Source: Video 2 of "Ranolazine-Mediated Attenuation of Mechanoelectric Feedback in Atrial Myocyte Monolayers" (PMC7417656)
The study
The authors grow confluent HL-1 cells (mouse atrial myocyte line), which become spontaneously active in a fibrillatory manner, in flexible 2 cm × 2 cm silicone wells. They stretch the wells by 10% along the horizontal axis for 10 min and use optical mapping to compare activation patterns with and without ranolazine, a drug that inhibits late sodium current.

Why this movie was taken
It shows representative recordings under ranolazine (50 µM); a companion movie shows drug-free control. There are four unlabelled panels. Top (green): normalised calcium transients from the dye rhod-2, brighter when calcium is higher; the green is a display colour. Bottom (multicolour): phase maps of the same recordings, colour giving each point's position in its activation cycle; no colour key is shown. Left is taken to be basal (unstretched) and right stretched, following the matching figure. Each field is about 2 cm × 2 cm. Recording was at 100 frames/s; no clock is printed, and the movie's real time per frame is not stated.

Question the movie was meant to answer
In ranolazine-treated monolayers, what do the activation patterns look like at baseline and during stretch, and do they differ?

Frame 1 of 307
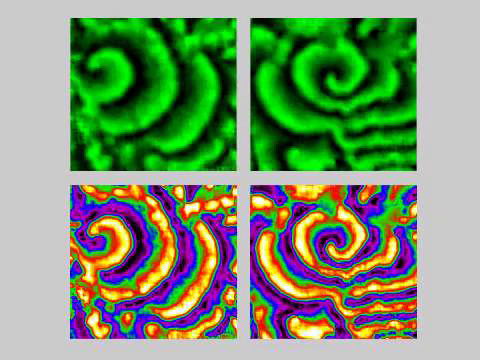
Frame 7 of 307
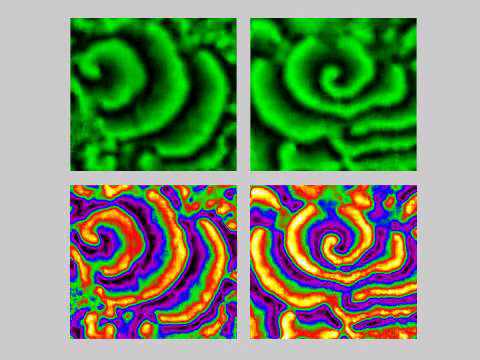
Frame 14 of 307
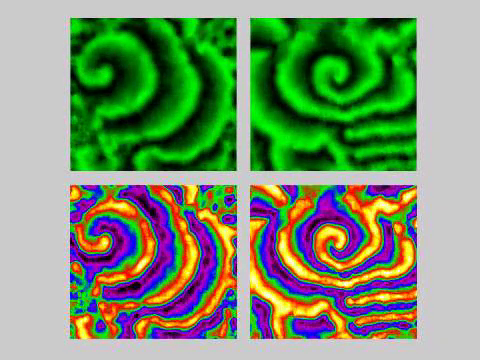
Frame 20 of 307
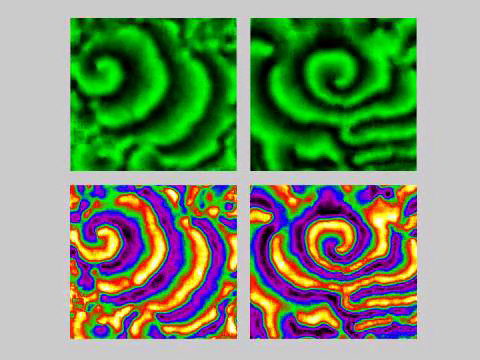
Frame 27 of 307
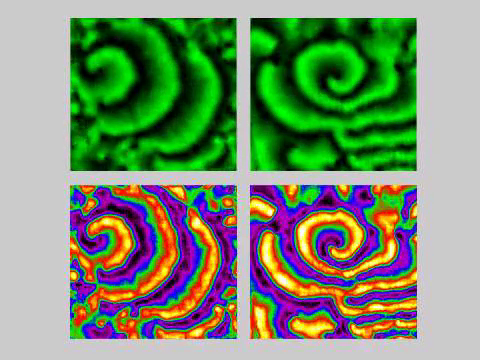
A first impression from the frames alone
Two separate block sites fail on the same rotor turn, three times running, then part company. In the kymograph through the upper left, waves stop short roughly near frames 5, 86, 168 and 252, about every 82 frames, or three turns of 27.5 frames. The notes place failures above the core near frames 84, 166 and 248, so both sites drop the same wave. The gap above the core then fails again near frame 274, while the upper-left cells still answer near 282. The shared timing suggests that the upper margin behaves as one domain locked 3:2 to the rotor. In that case a missed wave would be a regional event, and the extra failure would be a local uncoupling. Independent 3:2 blocks could also align by chance, since their phase would then stay fixed. The summary says the sites follow the same cycle but does not ask whether they are coupled.

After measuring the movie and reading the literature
Two slow patches skip every third rotor wave
In one stretched heart-cell sheet two small patches each skip every third wave from the same rotor at about the same moment, three times out of three, but the tissue between them answers every wave, so they look like two separate slow patches paced by one source and not one linked region.

A single rotor drives this stretched, ranolazine-treated sheet with a period of 27.55 frames, and most of the sheet follows every beat. Two small islands near the upper margin fire twice and then miss once. The left has upstrokes at 31, 62, miss, 114, 146, miss, 197, 228, miss, 280; the top at 37, 68, miss, 120, 150, miss, 202, 232, miss, 293. In the three miss windows 52-62 of 63 top pixels and 32-34 of 48 left pixels are silent; my left box includes some border tissue.

What could not be tested comes first: there is no voltage signal, no measured refractory period, no silencing of one site and no longer record. Cause and coupling therefore remain inference.

Two details of the first reading change. Frame coincidence is not wave identity: the gap and the left island's right edge drop waves 3, 6 and 9, but the lower-left stops in the supplied kymograph are waves 2, 5 and 8. Fronts reach that island from both sides, one wave apart. The late parting is also incomplete. Wave 9 crept in and died near 253-258; wave 10 failed at the gap, yet 56 of 63 top pixels still fired late, by a slow route from the upper left.

The proposed single upper-margin domain is not supported. The islands are separate areas at least 17.7 pixels apart, and 190 of 190 strip pixels between them answer every wave, the first reader's own refutation test. Other margin sites follow other ratios. The ordinary explanation is two slow patches with Wenckebach-type block. In the left island entry delay grows before 3 of 3 drops at both entries, by 2-4 frames; over all pixels the median growth is 2, 3 and 4 frames in both islands, against -1, 1 and 1 in the strip. Against this, 19% of island pixels show no growth in the first cycle, and one top site shortened by a frame. Two such patches under one clock keep whatever relation they begin with, so three shared drops amount to one coincidence, at about one in three.

Areas at the 2/3 rate also occur unstretched and without drug, where the sampled large islands fire mostly evenly, so the ratio cannot be tied to stretch or ranolazine. The paper does not describe it in any of its seven figures or the text read. Periodic block at slow regions under a rotor is known from modelling and frequency domains from atria. What remains is a tidy example, in one recording, of a known phenomenon.

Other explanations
1) One upper-margin domain locked 3:2 (first reader). For: 3 of 3 misses close in time. Against: 190 of 190 strip pixels are 1:1 and other margin sites have other ratios. About 4%.
2) Two patches weakly coupled through the strip or a slow side route, biasing which wave is dropped. For: in-step misses; similar delay growth (2, 3, 4) in both, though the shared reference times contribute to this; one slow entry into the top patch from the upper left, frames 274-292. Against: in the folded activation maps no failure was seen spreading across the strip. No perturbation, so not excluded. About 10%.
3) Calcium-only failure with action potentials still 1:1. For: only calcium is imaged, and the paper lists this as a limitation. Against: fronts stop at borders and entry delay grows beforehand. About 5%.
4) Filtering, per-pixel normalisation or compression. For: the paper smooths in space and time and scales each pixel 0-1, so weak responses could be hidden. Against: timings hold across thresholds, and 1:1 tissue nearby shows every beat. About 1%.

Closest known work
Nearest opened: PMC4935945 (opened by keyword), simulations in which spiral waves meet a region of longer refractory period and every second wave is blocked, called a 'well known Wenckebach block phenomenon'. Same: periodic drops at a slow patch under a faster rotor. Differs: model, 1:2, one heterogeneity, and the block spreads and ends the spiral.
PMC3465829 (opened by keyword), a review: tissue that cannot follow a rotor 1:1 shows complex block and well-demarcated frequency domains. Differs: whole atria, no wave-by-wave timing of two patches.
PMC7417656 (opened): source, does not describe it.
PMC13441843 and PMC6438583 (abstract openings only): models of inactive or non-conducting cells; general link only.
Left as new: only the wave-by-wave timing of two 3:2 islands in one HL-1 sheet. My ten searches cover titles and abstracts only.

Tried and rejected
Spectral 2/3-rate map alone: also catches evenly timed 1.5-turn rhythms, so upstroke timing was needed. First delay map failed because its mask threshold was too high; redone in a check. Counting three shared drops as independent: rejected. Treating frame coincidence as the same wave: rejected for the lower-left border. At (20,80) the weak upstrokes at 253 and 295 pass thresholds 3 and 4.5 but not 6 or 8, so wave 9 there is called abortive and the 295 event is weak evidence. (22,48) scored 10 of 11 waves; the eleventh falls beyond the end of the record. Reference times at (42,80) are uneven (29, 27, 26 frames), so delay growth was judged against the strip.

